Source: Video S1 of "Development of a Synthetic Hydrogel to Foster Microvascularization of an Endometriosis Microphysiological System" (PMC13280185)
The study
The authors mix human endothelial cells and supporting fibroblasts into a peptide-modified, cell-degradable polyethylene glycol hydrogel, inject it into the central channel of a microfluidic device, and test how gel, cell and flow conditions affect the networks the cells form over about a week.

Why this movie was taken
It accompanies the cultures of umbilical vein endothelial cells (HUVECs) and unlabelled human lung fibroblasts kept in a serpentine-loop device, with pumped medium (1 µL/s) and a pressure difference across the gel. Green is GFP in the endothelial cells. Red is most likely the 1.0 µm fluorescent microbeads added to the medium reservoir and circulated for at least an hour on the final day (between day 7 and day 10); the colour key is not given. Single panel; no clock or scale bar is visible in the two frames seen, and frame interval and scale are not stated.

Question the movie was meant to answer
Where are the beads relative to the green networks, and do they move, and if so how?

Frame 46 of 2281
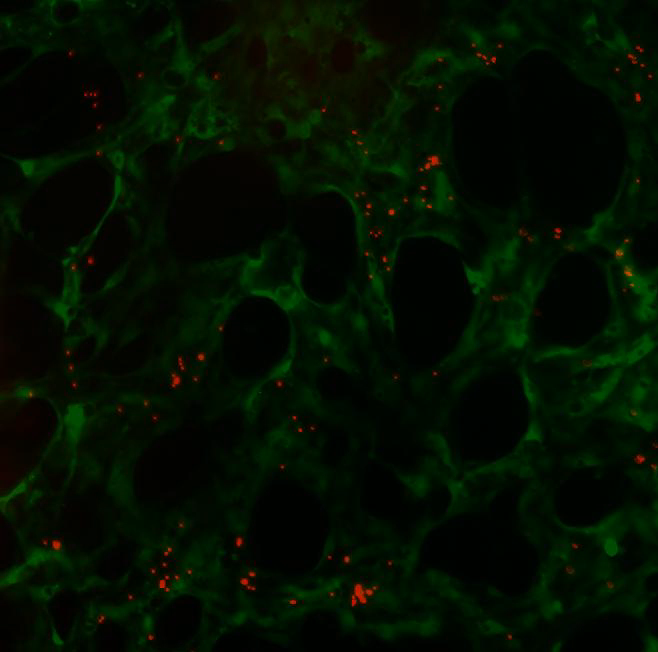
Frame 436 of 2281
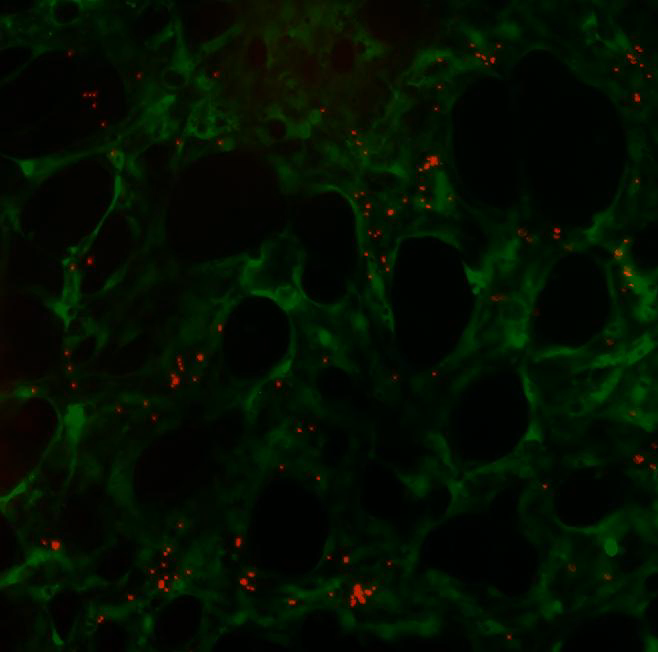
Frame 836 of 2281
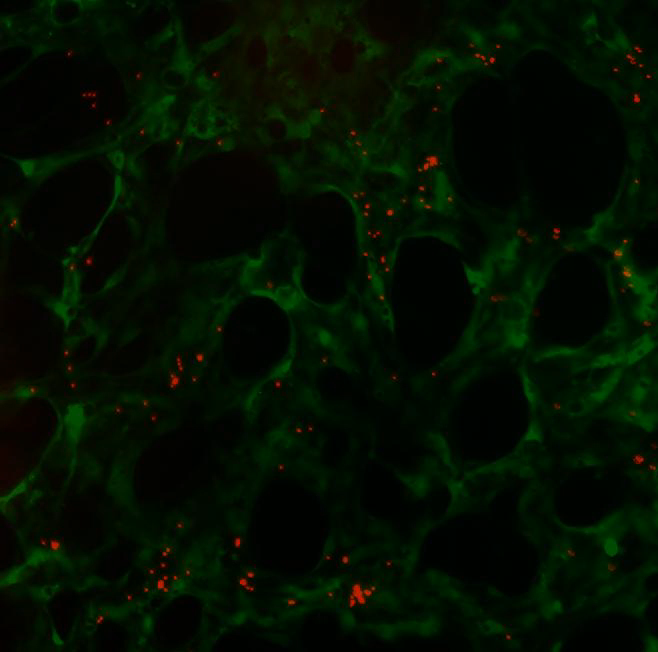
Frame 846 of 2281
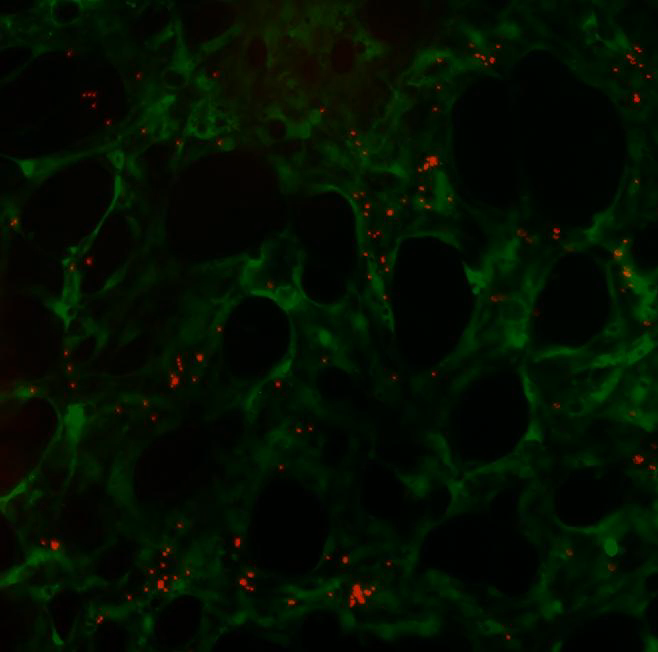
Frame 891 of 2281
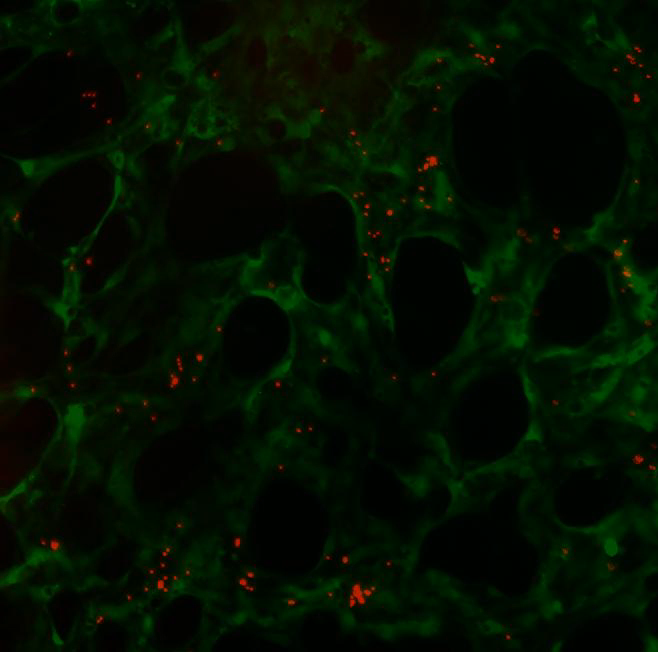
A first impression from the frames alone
Beads on almost the same projected approach take opposite sides of the round island. The close-ups show the first traveller (frame 66) and the third (frame 1576) at nearly the same point between the resting pair and the island, about one to two bead widths apart even after allowing for drift of the held beads. The first then goes left and slow; the third goes right and fast. The second passes slightly to the right of both and also goes right. In slow laminar flow a bead's side at a divider is set by which side of the dividing streamline it lies on, so such similar projected positions suggest that the line is very close or that depth decides. Depth could also explain the speed difference, if the left-going bead lay nearer a wall. A bead carried by a cell choosing a direction would look similar. There are only three beads.

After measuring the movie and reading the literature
Neighbouring beads part ways at a vessel fork
Three tracer beads reached a fork in a lab-grown vessel network by nearly the same path; the leftmost went left into a long slow loop and the other two went right, which ordinary slow flow can explain but three beads cannot prove.

The tests that would settle why these beads part could not be run: there is no depth, scale or clock, only three beads use the fork, and the paper's other movie shows no beads. What follows separates what is seen from what is inferred.

Medium with micron-sized beads was pumped past a gel of self-assembled human vessels. Most beads in view are stuck. Three travel up one channel to a fork below a round GFP-free island. One of three goes left and two go right; all three later reach the same place beyond the island.

After correction for about 4 px of shared drift, the beads lie in a definite order just before parting: first, second, third from left to right, with the outer two 2-4 px apart, roughly half to one apparent bead width. So the first reader is right that they are close, and wrong that the second is rightmost. The leftmost bead went left. With three beads, that match arises by chance one time in three.

The left loop took 1368 frames over 297 px; the right arm took 192 and 196 frames over 117 and 104 px. The left-going bead was the fastest in 4 of 4 approach gates, so lying near a wall on the approach does not explain its slowness. Inside the left arm its speed ranged from 0.06 to 0.39 px/frame, so passing wall contact there is possible.

The simplest account is slow flow splitting unevenly, with only fluid at one edge entering the left arm. Several measurements limit it. Some 50 px upstream the first bead lay right of the second, and their projected paths cross. Mixed order also occurs at the upper-left fan. The first bead approached up to twice as fast as the others, and the two right-going beads differ up to about 1.5-fold at single gates despite similar totals, so a changing flow is not excluded. Crude jitter estimates of 0.6-2 px match the separations. Brightness and spot size show no depth difference, a weak test. The green layer is effectively frozen, so it can neither show cells carrying beads nor place beads against walls to better than about 4 px.

The paper uses this movie to show perfusion. No tracks or fork choice appear in the passages read or in the figures opened. In channel networks, red cells near walls are already known to follow streamlines into the nearer branch, and a separation surface is a standard idea. What is left as new is one small instance, with rigid beads, in a self-assembled network.

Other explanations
These are not exclusive of the best explanation; percentages are for a material contribution.
1. Depth decides the side (about 35%). For: projected crossings. Also B1's higher approach speed would fit a different depth. Against: integrated brightness 1827±209, 1943±279, 1886±181 and spot size 2.34, 2.30, 2.29 px do not differ, a weak test.
2. Random jitter crosses the boundary (about 25%). For: transverse apparent diffusion 0.004-0.05 px²/frame for most slow beads (0.076 in one) against about 0.001 for held beads; 0.004-0.05 gives roughly 0.6-2 px over 45 frames, like the separations. Against: wall following and compression inflate it; not measured for fast beads.
3. Flow split changed with time (about 20%, raised). For: B1's approach was up to twice as fast as the later two; B2 and B3 have similar totals, but individual right-arm gates differ by up to about 1.5-fold (for example 18 and 27 frames for y 370-350). Against: B2 and B3 approach times agree closely about 1000 frames apart; no shared trend in other beads.
4. Left bead slow because it approached nearer a wall (about 10% as main cause). Against: fastest in 4 of 4 approach gates. Wall contact later, inside the arm, stays possible.
5. Beads carried by cells choosing a way (under 5%). Against: repeated paths and fast approach. Cannot be tested directly because green is frozen and fibroblasts are unlabelled.
6. Tracking or drift artefact (under 3%). Against: visible by eye; local residuals small.

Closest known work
Nearest opened: PMC6941945 (passages). Red cells in a 176-channel network: cells near walls follow streamlines into the closer branch, and an upstream skew carries to later forks. Same: side linked to sideways position. Differs: many deformable cells in designed channels, quantified.
PMC11480766 (passages): defines the separation surface and reports 4.8% of red cells crossing the parent-vessel symmetry axis before the fork. Same: particles near a separation surface. Differs: lingering red cells, known geometry.
Not opened (abstract openings only): PMC5114676, red-cell partitioning; PMC13351919, lateral movement and lingering in living vessels.
Left as new: only that individual rigid beads are seen doing this at one fork of a self-assembled network in synthetic gel. The searches found no such bead tracks but were narrow.

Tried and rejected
Rejected: drift as the cause; the corrupted frame near 841. Not informative: depth from brightness or spot size; shared flow change from other beads' speeds. Other forks as replicates: a right-hand site is two feeders merging; a lower site is B2 and B3 taking separate lanes and rejoining; the upper-left fan has mixed order. Withdrawn from my first draft: that equal B2/B3 transit shows steady flow, since gate times differ locally; and that B1 sped up simply on rejoining, since part of the fast stretch is on its own lane. Automatic links were joined by hand (B1 gap about frames 1489-1533), after the fork passage. Not run: 3D tracking, flow model, more beads (no data).

